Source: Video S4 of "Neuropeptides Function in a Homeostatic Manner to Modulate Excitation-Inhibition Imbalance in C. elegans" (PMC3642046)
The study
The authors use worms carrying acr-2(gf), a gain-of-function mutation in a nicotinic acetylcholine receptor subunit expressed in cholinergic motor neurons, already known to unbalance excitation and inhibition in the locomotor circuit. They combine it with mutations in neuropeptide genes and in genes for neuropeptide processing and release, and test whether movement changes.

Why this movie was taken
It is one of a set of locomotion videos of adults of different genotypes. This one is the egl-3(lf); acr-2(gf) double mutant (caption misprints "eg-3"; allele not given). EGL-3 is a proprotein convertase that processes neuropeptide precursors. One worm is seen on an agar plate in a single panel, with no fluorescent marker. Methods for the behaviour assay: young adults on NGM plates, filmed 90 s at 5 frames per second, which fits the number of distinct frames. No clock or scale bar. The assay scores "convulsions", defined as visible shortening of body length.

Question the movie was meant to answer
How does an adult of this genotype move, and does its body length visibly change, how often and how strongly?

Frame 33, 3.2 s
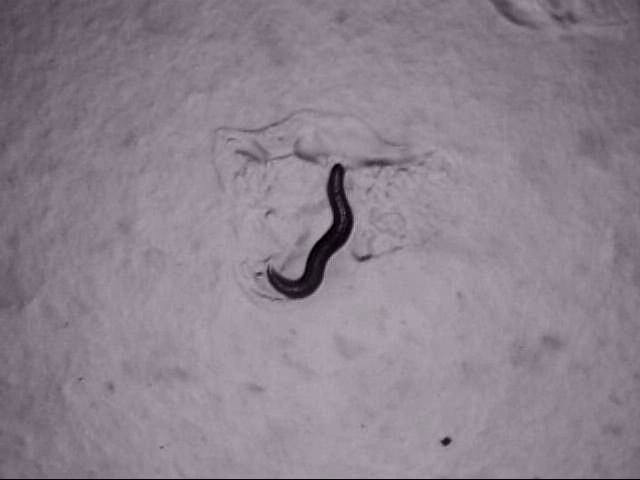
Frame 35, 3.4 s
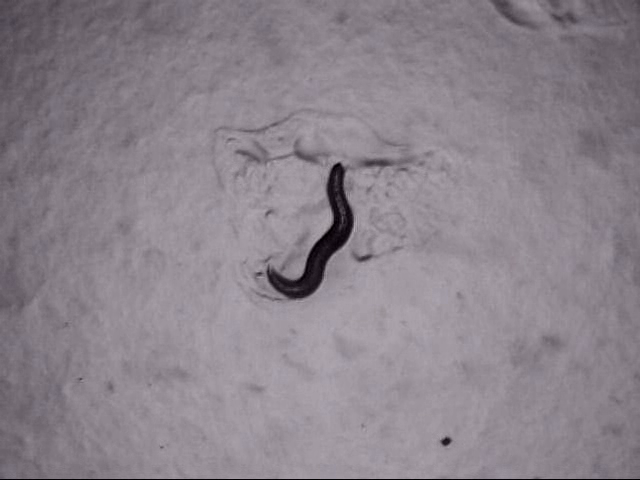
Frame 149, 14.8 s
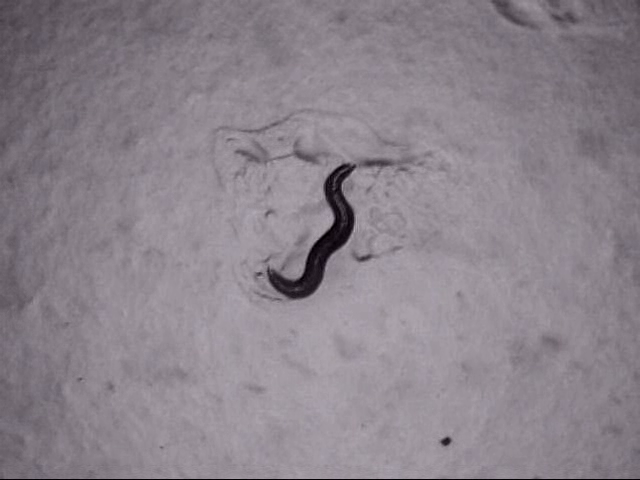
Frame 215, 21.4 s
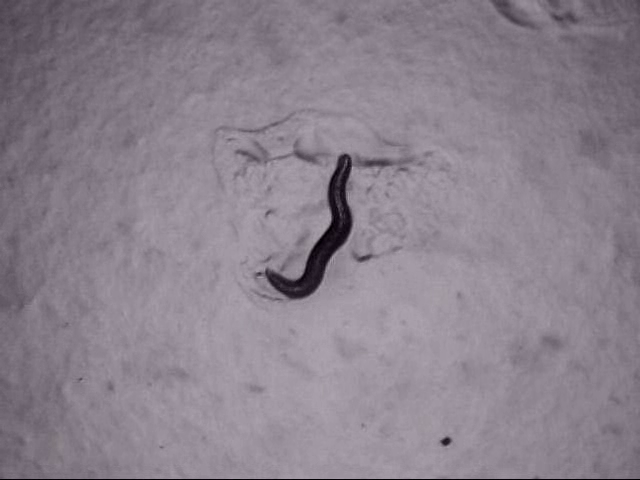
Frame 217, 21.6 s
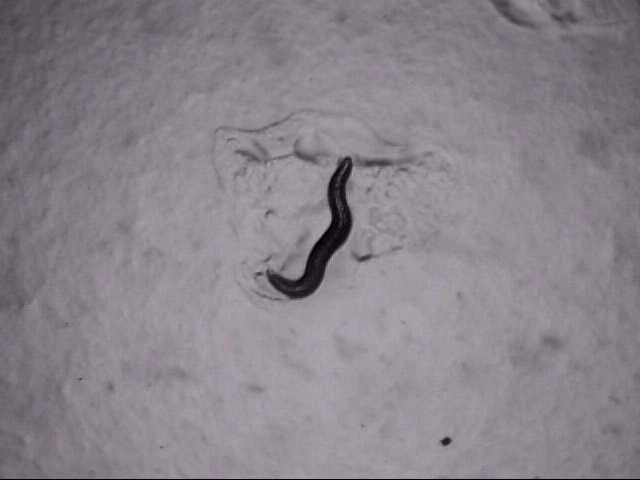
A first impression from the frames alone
The convulsion clock seems to ignore how strong the last convulsion was or when recovery ended. Seen: onsets near 1, 11, 21, 30.5, 42, 52.5, 62, 73.5 and 86 s give intervals of about 9.5-12.5 s (mean about 10.6 s), regular for a spontaneous convulsion. The weak bout near 42 s (about 5%) is followed after about 10.5 s, much like the intervals after 9-10% bouts. The wait between regained full length and the next onset varies more, from about 1.5 s (29 to 30.5 s) to about 5 s (47.4 to 52.4 s). Inference: timing may be set by a pacemaker-like process that keeps running through contraction and recovery. Muscle exhaustion, or a trigger set by reaching full length, would predict shorter waits after weak bouts or a fixed wait after recovery. The background describes convulsions as counts, not as a rhythm. Nine events in one worm is a small sample.

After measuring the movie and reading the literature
Convulsions come regularly; an independent clock is unproven
In one mutant worm nine whole-body shortenings came at fairly even intervals of about 10.6 seconds, but the film cannot tell whether a separate clock sets the timing or each convulsion restarts a slow recovery that outlasts the visible one.

First, what is missing. An independent clock would need long recordings of many worms, a reset test with a brief stimulus, and motor-neuron imaging. None can be done from this film. The statistical tests that could be run do not separate a free-running clock from a cycle restarted by each convulsion.

What is seen: one egl-3(lf);acr-2(gf) adult stays in place and shortens nine times in 90 s. Most bouts shorten it by 10-11.5%; bouts 1 and 5 by about 7%, the first from an already shortened start. Contraction is fast and re-extension slow. Eight onset intervals run from 9.4 to 13.4 s, mean 10.6 s, CV 0.10-0.13. Random timing is rejected. Bout 8 has an ambiguous onset.

"Ignores strength" rests on one clear weak bout, followed by 10.2 s (area) or 11.2 s (length). The slope of interval on amplitude is near zero, but its range allows about 2 s of change after such a bout. "Ignores recovery" depends on the definition of recovery: wait variance never significantly exceeds interval variance, and with 70% of length regained the two are equal. The compensation between slow recovery and short wait is partly built in by a shared time point.

One result favours the first reader. Even after visible recovery the waits are too even for a memoryless trigger (p 0.004-0.03), and dead times of 60% of the cycle or less are rejected. So something hidden continues after the body has mostly re-extended. Slow rebuilding of excitability to a threshold would do this; so would a pacemaker.

One of four other movies, sbt-1(lf);acr-2(gf), repeats the regularity, with six detected events plus one by eye, but its spacing falls from about 15 to 10 s. That speaks against a fixed period. The other three could not be measured, so no link between peptide loss and regularity is shown.

The source paper plots rates (Figs 1, 3, 7) and synaptic currents over about one second (Fig 4), with no intervals in the passages read. Its mean rate for this genotype is about twice mine, unexplained, so the absolute period is uncertain. The nearest paper opened, PMC7930185, plots event times in acr-2(gf) worms, calls them sporadic and suggests a threshold; I could not see its raster. Searches found no interval statistics in open literature.

Verdict: regular spacing is real in this worm; a threshold cycle with slow hidden recovery is the ordinary account, and the clock is unproven.

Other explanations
1. Free-running pacemaker that ignores contraction and recovery. For: 8 even intervals; 1 of 1 clear weak bout followed by a normal interval. Against: residual from a fixed grid 1.17 s, inside both the reset range (0.58-1.76) and fixed-clock range (0.53-1.37); lag-1 correlation -0.23, p=0.62, so no sign of clock correction; 2 of 2 rhythmic worms show period drift, marked in sbt-1. About 15%.
2. Trigger on regaining full length. Against: waits vary, and the weak bout's wait (5.2-5.6 s at 90-95%) is among the longer. For: wait variance not significantly greater than interval variance. About 10%.
3. Muscle exhaustion scaled to amplitude. r = -0.17, CI -0.78 to 0.61; slope 95% -0.67 to +0.47 s per %, so up to about 2 s earlier after the weak bout is not excluded. About 8%.
4. Pure random timing: rejected in this worm. Under 1%.
5. Defecation rhythm, about 45 s in wild type (background knowledge): unlikely, about 2%.

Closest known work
Nearest, PMC7930185 (opened): rasters of convulsion times in 21 unlesioned and further lesioned acr-2(gf) worms (Fig 3B; legend read, figure not seen); calls convulsions sporadic, proposes a threshold. Same: spontaneous whole-body shortenings with individual event times. Left as new: an interval CV and amplitude-interval check in one egl-3;acr-2(gf) worm, and similar spacing in one sbt-1;acr-2(gf) worm. Its raster might already show comparable regularity.
PMC2787625 (opened): 9±1 convulsions per minute in acr-2(gf); rate only in passages read.
PMC3642046 (source, opened): rates.
PMC7326331 (opened): rate under arecoline.
PMC8560089 and PMC5780044 (abstracts only): oscillators for undulation and backward movement, different rhythms.

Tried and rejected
Needed but not possible here: longer recordings, more worms, a stimulus that resets or fails to reset the rhythm, and motor-neuron imaging. Midline length failed in the other movies (self-overlap, hidden tails, jumping ends), so optic-flow strain and a motion kymograph were used. The strain detector found 8 of 9 main events (first lost). A stricter regional detector found 7 of 9 in the main movie and 5 in sbt-1, giving CVs of 0.48 and 0.43 because events were skipped; not used for rhythm. A parallel run returned nothing. The negative recovery-wait correlation (-0.26 to -0.76) was set aside: both share one time point, and read-out error alone gives a median r of -0.34 to -0.67. My first version offered dead times of 70-85% without saying that 70% fits only marginally and that this exceeds most of the visible recovery; corrected with a check.

